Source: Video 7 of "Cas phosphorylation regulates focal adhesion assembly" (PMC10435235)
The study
The authors film human cells attaching and spreading on extracellular matrix, and test what the adaptor protein Cas, its binding partners Crk and CrkL, and Src-family kinases (SFKs) do in focal adhesion assembly.

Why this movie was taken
It compares perturbed cells with controls. MCF10A human mammary epithelial cells carry mScarlet-tagged Cas, made by editing the Cas gene (magenta), and express YFP-vinculin, a focal adhesion protein (green); overlap looks white. Live two-colour TIRF imaging shows only the region close to the glass, here collagen-coated, as cells attach and spread. Top row, left to right: control siRNA, siCrk, siCrkL, siCrk+CrkL. Bottom row: DMSO (solvent control), then eCF506, a pan-SFK inhibitor (100 nM, added just before seeding). Frames 20 s apart; no clock is printed. Scale bars 10 µm. Top panels are blank by the last frame, probably because those recordings are shorter. Colours are inferred from the paper's other videos.

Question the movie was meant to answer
Does depleting Crk and/or CrkL, or inhibiting SFKs, change when and where Cas and vinculin appear at the cell-substrate contact, compared with the matching control?

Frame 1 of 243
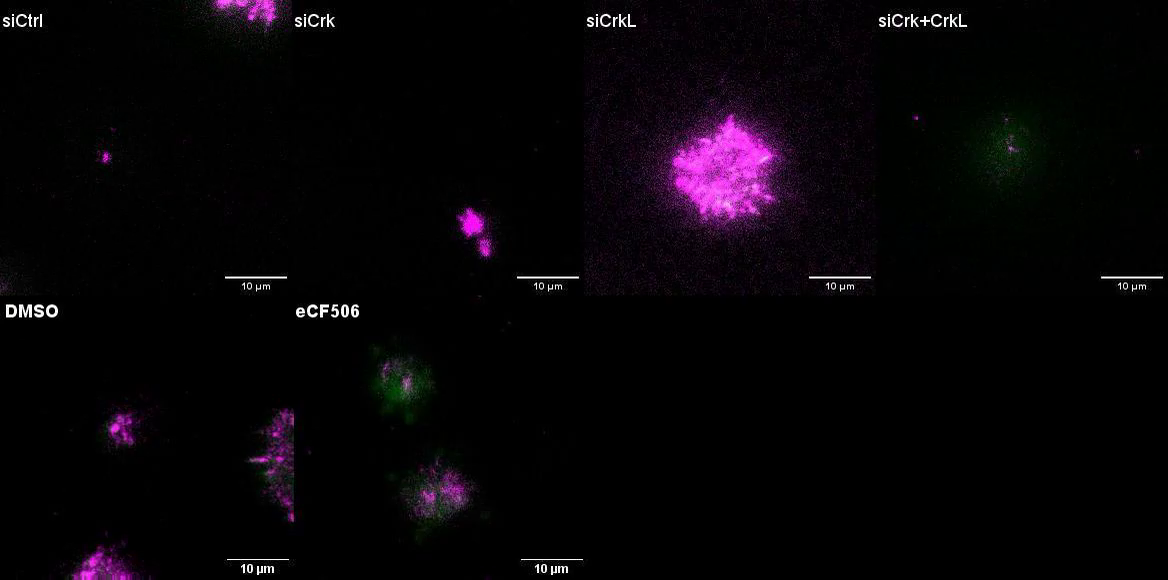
Mammary epithelial cells are just making first contact with collagen, and in most of them Cas is the main protein detectable at the glass. Collagen-bound integrins normally cluster and recruit adaptors. From other work, SFKs phosphorylate Cas, creating docking sites for Crk and CrkL, which bring in exchange factors such as DOCK1 and C3G (PMC12071665) that activate Rac and Rap1 to drive spreading and further integrin activation. Vinculin binds talin and actin, strengthening adhesions as they come under force. Removing Crk/CrkL or blocking SFKs tests whether this signalling is needed for Cas clusters to go on to gain vinculin.

The cells are not at the same stage. The siCtrl, siCrk and upper DMSO cells touch down through small Cas patches with little visible vinculin, whereas the siCrkL cell already has a Cas-rich footprint about 15 µm wide, and vinculin is clustered along its ragged edge beneath the intense Cas. The doubly depleted cell shows only Cas specks within a faint vinculin haze, and the two eCF506 cells show Cas clusters within mostly diffuse vinculin, probably cytosolic protein near the membrane rather than assembled adhesions. These differences may simply reflect landing time, and expression or display scaling may affect brightness, so no treatment effect can be read yet.

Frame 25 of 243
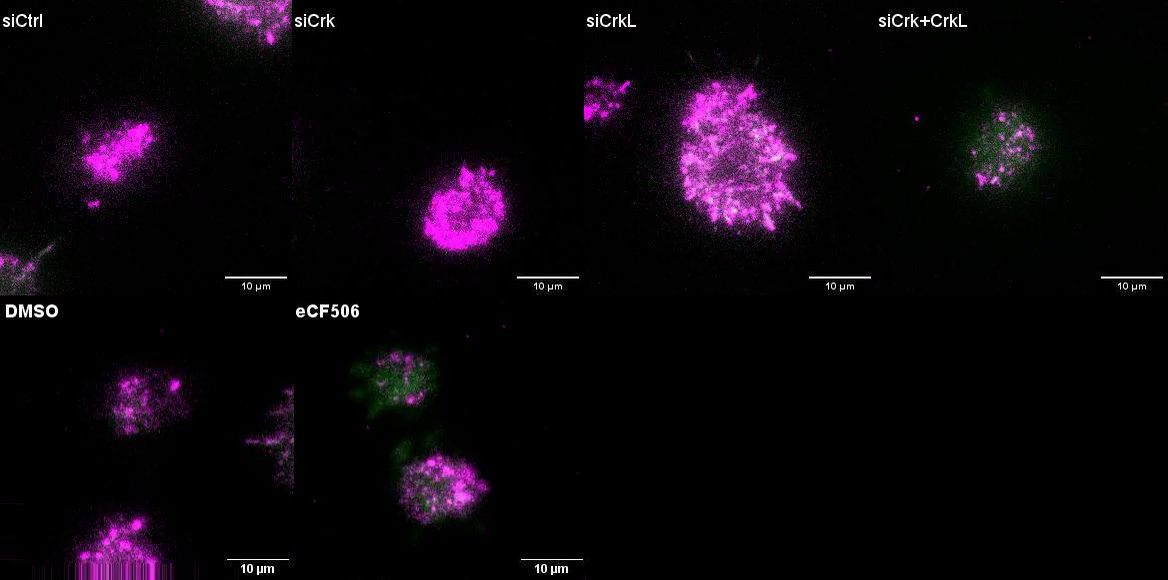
Over these three minutes (each image is held for three frames) the cells enlarge their contacts by adding Cas clusters, and vinculin lags in the siCtrl and siCrk cells. In the siCtrl cell one Cas patch stays small for about a minute, then a second appears 3–4 µm away and the two merge about a minute later. In the siCrk cell two patches fuse within the first minute and grow into a disc about 14 µm wide, so losing Crk alone does not block Cas assembly or early spreading, perhaps because CrkL substitutes. Neither cell yet shows discrete vinculin clusters, only a faint haze under the Cas.

The siCrkL cell, further along, spreads to roughly 19 by 25 µm. Its Cas resolves into radially elongated clusters at the margin, many of which already contain vinculin, probably as actin pulls on them.

The doubly depleted cell gains discrete Cas spots, some overlapping vinculin, and extends from specks to about 9–14 µm, close to the siCtrl cell at this moment. The larger eCF506 cell roughly doubles its Cas-covered area, while its vinculin stays largely diffuse with a few puncta. Cas clustering therefore persists in both, and neither is yet behind its control in contact size.

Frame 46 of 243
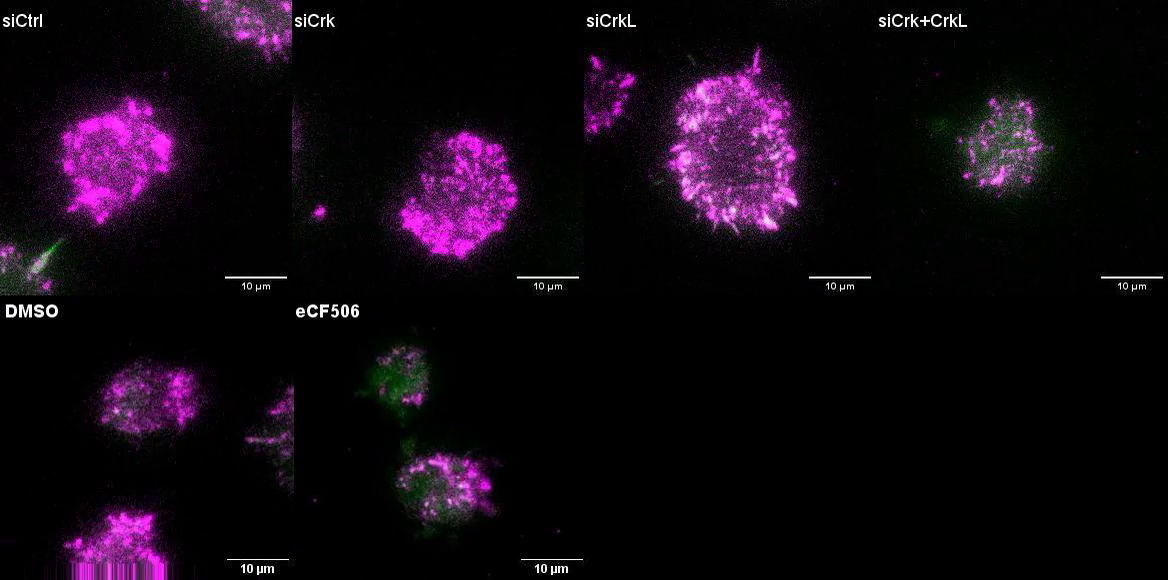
The control and siCrk cells now move from patchy contact to true spreading, each reaching about 17–20 µm in a little over two minutes. The siCtrl cell founds a separate Cas spot beyond its edge, enlarges it and joins it to the main patch within about a minute; its centre then dims, leaving a Cas-rich rim. Adhesions are probably assembling at the advancing edge while older clusters disperse behind it. Losing Crk alone still leaves this outward growth intact.

The siCrkL cell slows, gaining about 3 µm, and reinforces its margin: radial clusters increasingly contain both Cas and vinculin as the centre clears, consistent with maturation under actomyosin pull. A more advanced siCtrl neighbour builds one long vinculin-rich adhesion, with Cas overlapping mainly nearer the cell body, so the control can also recruit strong vinculin.

The doubly depleted cell roughly doubles its Cas-marked area, reaching about 14–17 µm, and some clusters contain vinculin, so it is still spreading. The upper DMSO cell also doubles its area. The eCF506 cells instead nearly stop: the larger gains about a fifth and the smaller contact shrinks, yet Cas persists and the larger cell gains small vinculin-positive clusters near its edge. This is the first separation of eCF506 from DMSO, though landing stage could contribute.

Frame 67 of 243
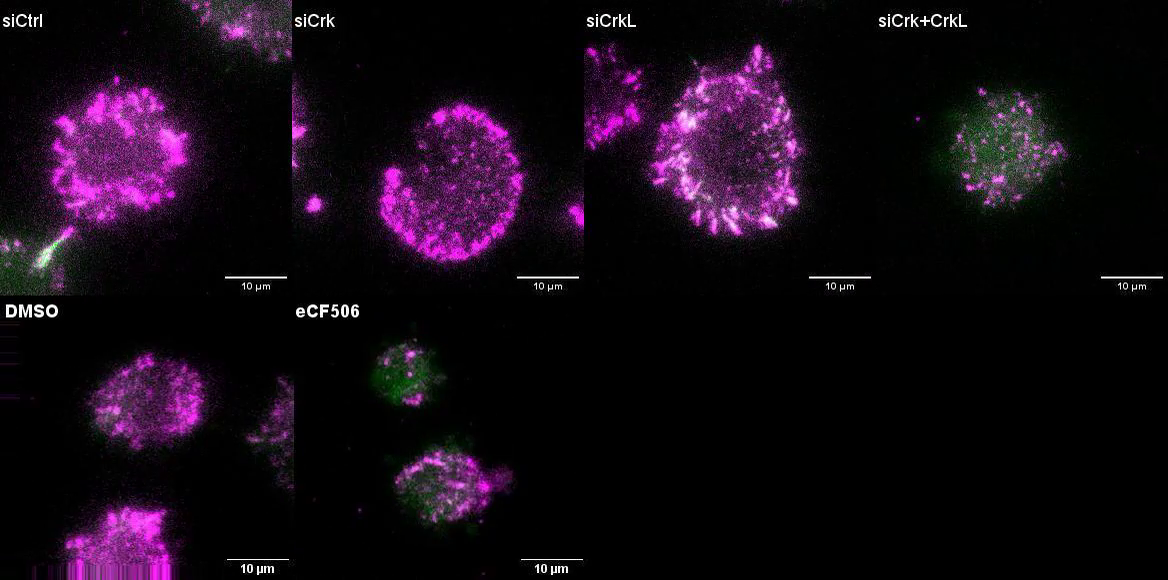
The siCtrl and siCrk cells now reorganise their contact from a filled pad into a ring: Cas builds up at the advancing margin while interior clusters thin out. This is clearest in the siCrk cell, which grows from about 20 to 25 µm in a little over two minutes. Its Cas-poor flank is gradually bordered as the rim extends along it, but a gap remains. New integrin clusters are probably nucleating under the protruding edge while inner ones disassemble, so losing Crk alone spares this turnover too.

In the siCtrl cell, now about 21 µm wide, vinculin begins to gather into clusters around the Cas-rich margin some six to seven minutes into the recording, although bright Cas hides it in the overlay. The siCrk rim carries no comparable vinculin clusters yet. The siCrkL cell advances unevenly, and its radial adhesions keep strong vinculin. In the control neighbour, Cas now marks the outer end of the vinculin-rich adhesion, perhaps newer assembly ahead of older, loaded structure, unless it belongs to the adjoining cell.

The doubly depleted cell widens to roughly 18–19 µm, but through scattered Cas spots without a dense rim. The upper DMSO cell joins its two Cas lobes and broadens, whereas the eCF506 bodies stay the same size: the larger sends out a narrow protrusion filled with diffuse Cas. The contrast with DMSO is growing, though so few cells cannot settle it.

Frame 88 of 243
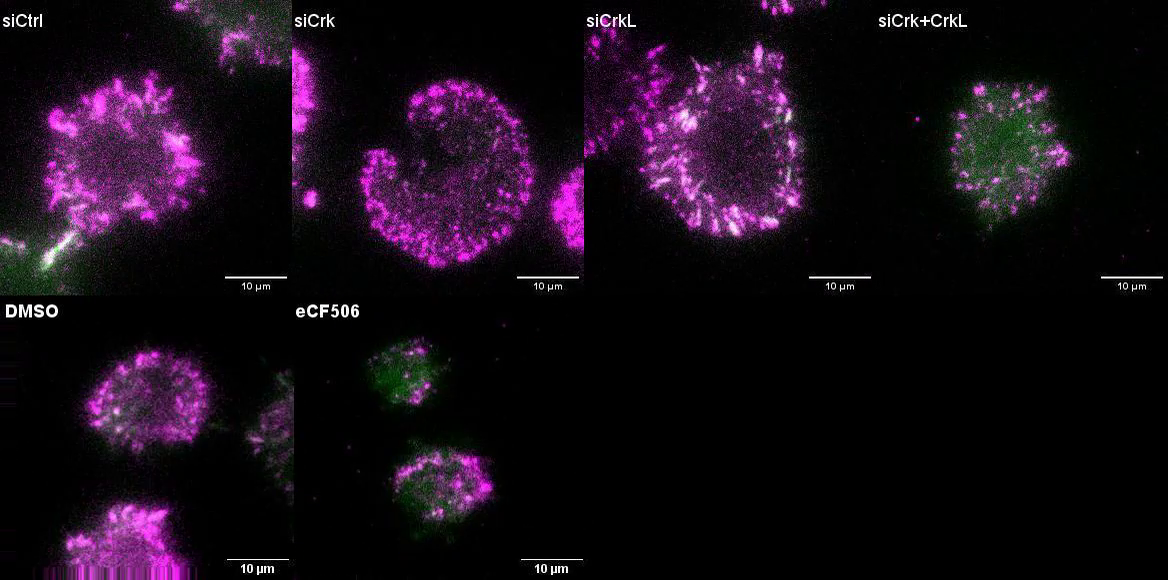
The siCrk cell keeps spreading by renewing Cas clusters at its margin, growing from about 25 to 29 µm in a little over two minutes. Its dense rim resolves into smaller clusters as interior Cas fades, consistent with adhesions forming under the advancing edge and dispersing behind it. The rim does not close: its two ends advance outward around a Cas-poor notch, where the membrane may be lifted off the collagen or integrins may not be engaged. The siCtrl cell also widens, to about 24 µm; its Cas clusters separate into radial projections, probably aligning with actin, and vinculin strengthens in many of them around the margin.

The siCrkL cell holds its size and its vinculin-rich marginal adhesions while the centre clears, suggesting stabilisation rather than spreading. The doubly depleted cell still enlarges, by about a third, to roughly 19 by 24 µm. It becomes angular, with sparse Cas clusters concentrating at its edges.

The upper DMSO cell gains about 2 µm and forms a clearer Cas rim, while the lower one gains strong vinculin in the adhesions facing its neighbour. The larger eCF506 cell pulls back its protrusion, extends it again and withdraws it within about two minutes, leaving Cas concentrated at that edge: SFK inhibition permits clustering here, but no extension was stabilised.

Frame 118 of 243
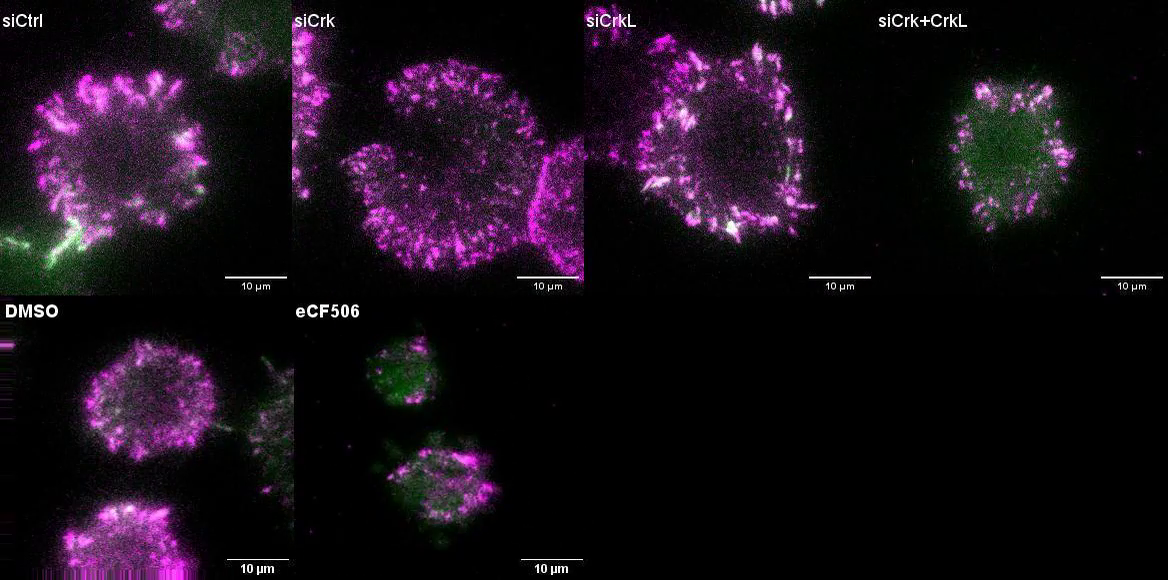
The siCtrl cell is now maturing its adhesions as it spreads to about 27–29 µm: over a little more than three minutes its Cas clusters coarsen into radial blocks and the centre clears. Vinculin keeps building in clusters around most of the margin, most obviously along one flank where Cas no longer hides it, having arrived well after Cas. Vinculin probably joins as actomyosin loads these sites. The siCrkL cell already had such adhesions and mostly holds its shape, adding Cas at one corner.

The siCrk cell widens to about 33 µm until a spreading neighbour meets it about eleven minutes into the recording. Its Cas rim then thins along that contact but persists on free edges, while the neighbour gains a continuous Cas-rich border there. Contact may be suppressing protrusion and adhesion renewal locally, although the neighbour could also be overlapping it. The Cas-poor notch stays open, and vinculin only now starts to show in the siCrk rim.

The doubly depleted cell is running out of growth at about 20 by 25 µm but gathers Cas into marginal clusters, several with vinculin, so these adhesions can still mature here. The upper DMSO cell keeps spreading, by about a quarter in area, and both DMSO cells now carry vinculin at their margins. The larger eCF506 cell rearranges Cas with only a slight gain.

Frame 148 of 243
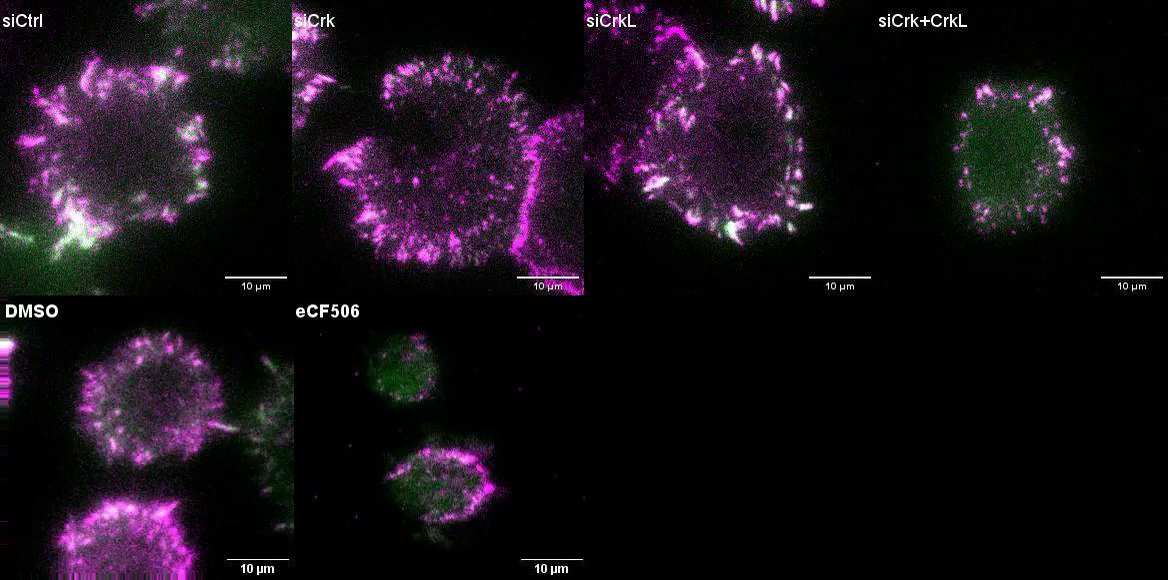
The siCtrl cell is slowing but not stopped: over three minutes it gains about 2 µm while its rim separates into fewer radial clusters, with vinculin strengthening in most of them, consistent with selective survival of loaded sites. The siCrk cell has nearly stopped widening and now follows the same route: its rim becomes discrete clusters and vinculin appears in many of them, about seven minutes later in the recording than in siCtrl although this cell began with more contact. One lip of the still-open notch condenses into a pointed Cas-rich adhesion that also gains vinculin, probably where actin tension converges. The neighbour's Cas border pushes another 1–2 µm into their contact, so that neighbour still protrudes or overlaps it. The siCrkL cell keeps its size while marginal adhesions become sparser.

The doubly depleted cell squares off without widening, retaining Cas and vinculin mainly at its corners and one flank.

The upper DMSO cell broadens from about 21 to 23 µm with more radial Cas clusters. The larger eCF506 cell, at about 17 µm, instead gathers scattered Cas into a nearly continuous rim late in the interval, while the smaller one loses clusters. SFK inhibition therefore does not prevent peripheral Cas organisation, but here it has not yet yielded comparable spreading.

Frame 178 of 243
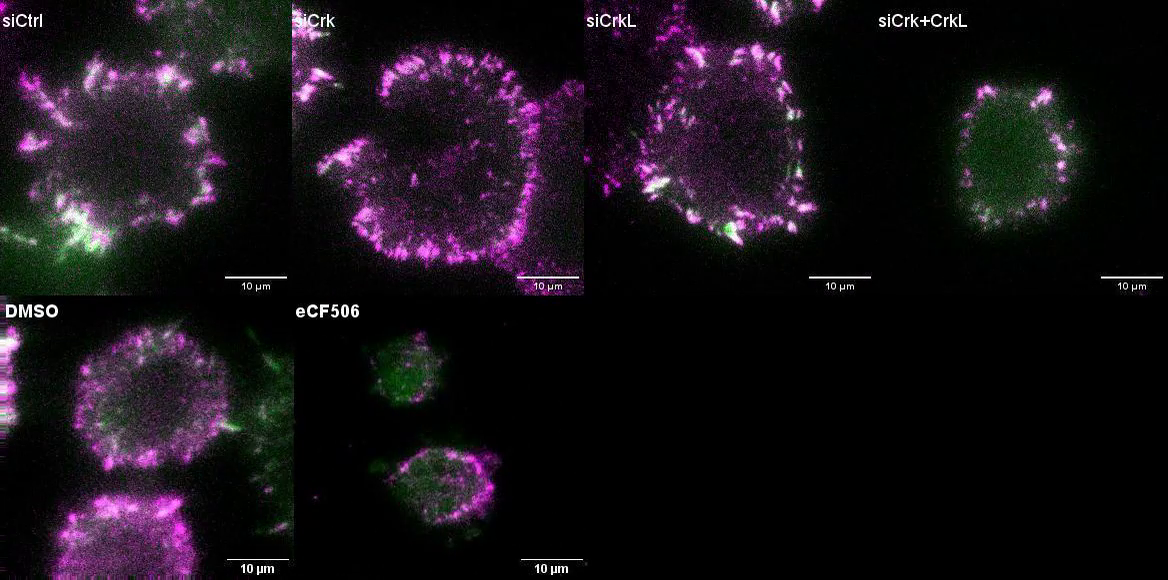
The siCrk cell is consolidating adhesions rather than gaining area: it loses most interior Cas clusters over three minutes and sharpens its rim into a row of radial, vinculin-containing blocks, so Crk loss here delays this control-like arrangement at most. Its pointed lip condenses into an oblique adhesion with clearer vinculin overlap, probably under actin tension, though the notch stays open. At the neighbour contact, the continuous Cas border slows to a halt, breaks into clusters and curves in line with the siCrk rim. It can be followed back without a break to the neighbour's advancing edge, which has displaced the siCrk edge by 2–3 µm since they met, although siCrk adhesions may now share the line.

The siCtrl cell still gains about 2 µm, mainly by drawing out long adhesions at its corners, as its clusters become fewer. The siCrkL cell is steady; one tip becomes vinculin-dominated, perhaps because Cas leaves older adhesions first. The doubly depleted cell coarsens its corner adhesions without spreading.

The upper DMSO cell widens by about 2 µm. The larger eCF506 cell stays near 17 µm and its rim fragments, despite a small Cas fringe beyond it, suggesting peripheral assembly without durable advance.

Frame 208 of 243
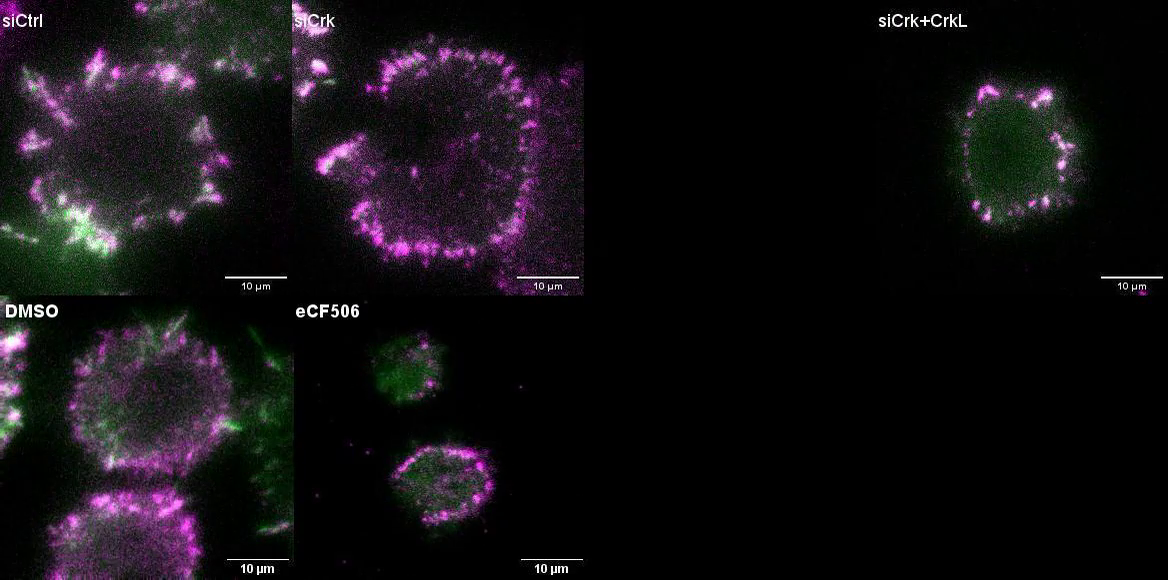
The siCtrl, siCrk and doubly depleted cells are now remodelling adhesions with little or no gain in area, while both DMSO cells still spread, the upper by about 2 µm in just over three minutes, narrowing the gap between them. The upper DMSO cell loses dense Cas blocks on the facing side and gains longer vinculin-containing radial adhesions on its far side, probably where actin bundles are loading.

The siCrk cell condenses its pointed lip further, with more vinculin overlap. The opposite lip founds a small Cas spot just beyond its edge and carries it about 2 µm outward, giving the lip a hook, yet the notch stays open. Its Cas rim thins and breaks up along the neighbour, which fits continued loss of adhesion renewal there. The doubly depleted cell keeps its size and consolidates Cas into fewer rim clusters.

The siCrkL tip I called vinculin-dominated regains Cas before that recording ends, so it does not support Cas leaving older adhesions first; the site was probably rebuilt.

The larger eCF506 cell keeps its Cas in an arc around one end, 16–17 µm long, while a diffuse Cas fringe beyond it comes and goes from one image to the next. SFK inhibition again leaves peripheral Cas assembly possible, and small vinculin puncta dot the rim, but without lasting advance or growth of that vinculin.

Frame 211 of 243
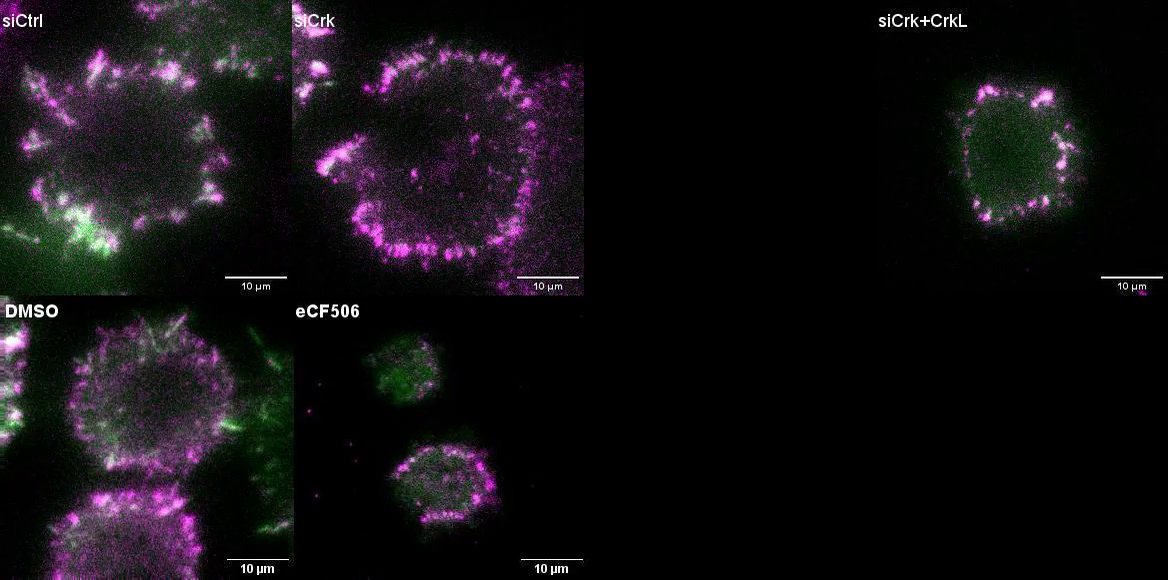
Nothing in the system changes lastingly across this single 20-second step: the main Cas and vinculin clusters of the siCtrl, siCrk, doubly depleted and DMSO cells keep their positions. In other cells, Cas and part of the vinculin exchange within tens of seconds (PMC3901934), while about 40% of vinculin stays bound for over half an hour (PMC6639384), so molecules are probably turning over within standing adhesions, though this movie cannot show that. Twenty seconds is too short to say whether any cell has stopped spreading.

The siCrk cell keeps the small Cas hook on the lip opposite its pointed adhesion, at the edge of the notch, which stays open. Local integrin clustering there does not yet amount to advance across the gap.

The larger eCF506 cell shows its rim slightly more broken in one arc and clearer in another. Its rim varies this much between most successive images, so this reads as continual small rearrangement of Cas rather than a directed shift.

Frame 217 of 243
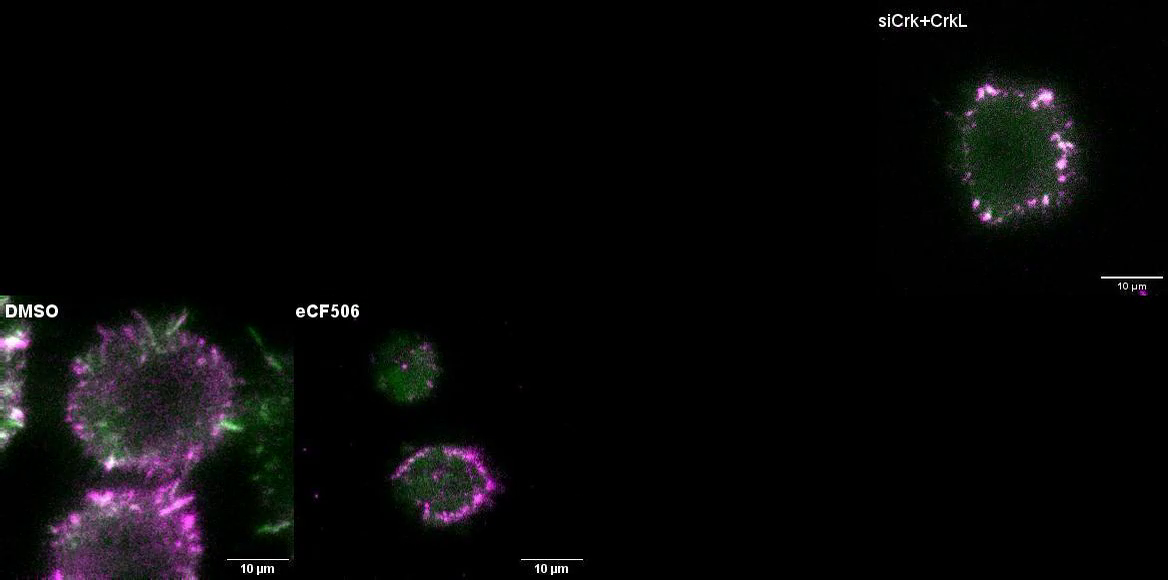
The DMSO cells are remodelling their margins, and these 40 seconds are too short to judge spreading, although the upper cell's area is still creeping up at its earlier pace. On the lower cell's side facing its neighbour, some blocky Cas clusters resolve into longer radial streaks. The upper cell keeps its elongated vinculin-containing adhesions on the far side, and a second one beside them gains clearer Cas at its outer end. Both changes fit adhesions growing along actin bundles under tension.

The larger eCF506 cell again redistributes Cas without advancing. Its rim is an almost continuous arc running round one end, while the opposite end stays Cas-poor, and the footprint remains about 17 µm long. Cas therefore still exchanges or assembles at the edge within tens of seconds, but without radial elongation or growth of the small vinculin puncta there, perhaps because these sites carry little load.

The doubly depleted cell holds its corner and flank adhesions. The siCtrl and siCrk recordings have ended, so it no longer has a matched control on view.

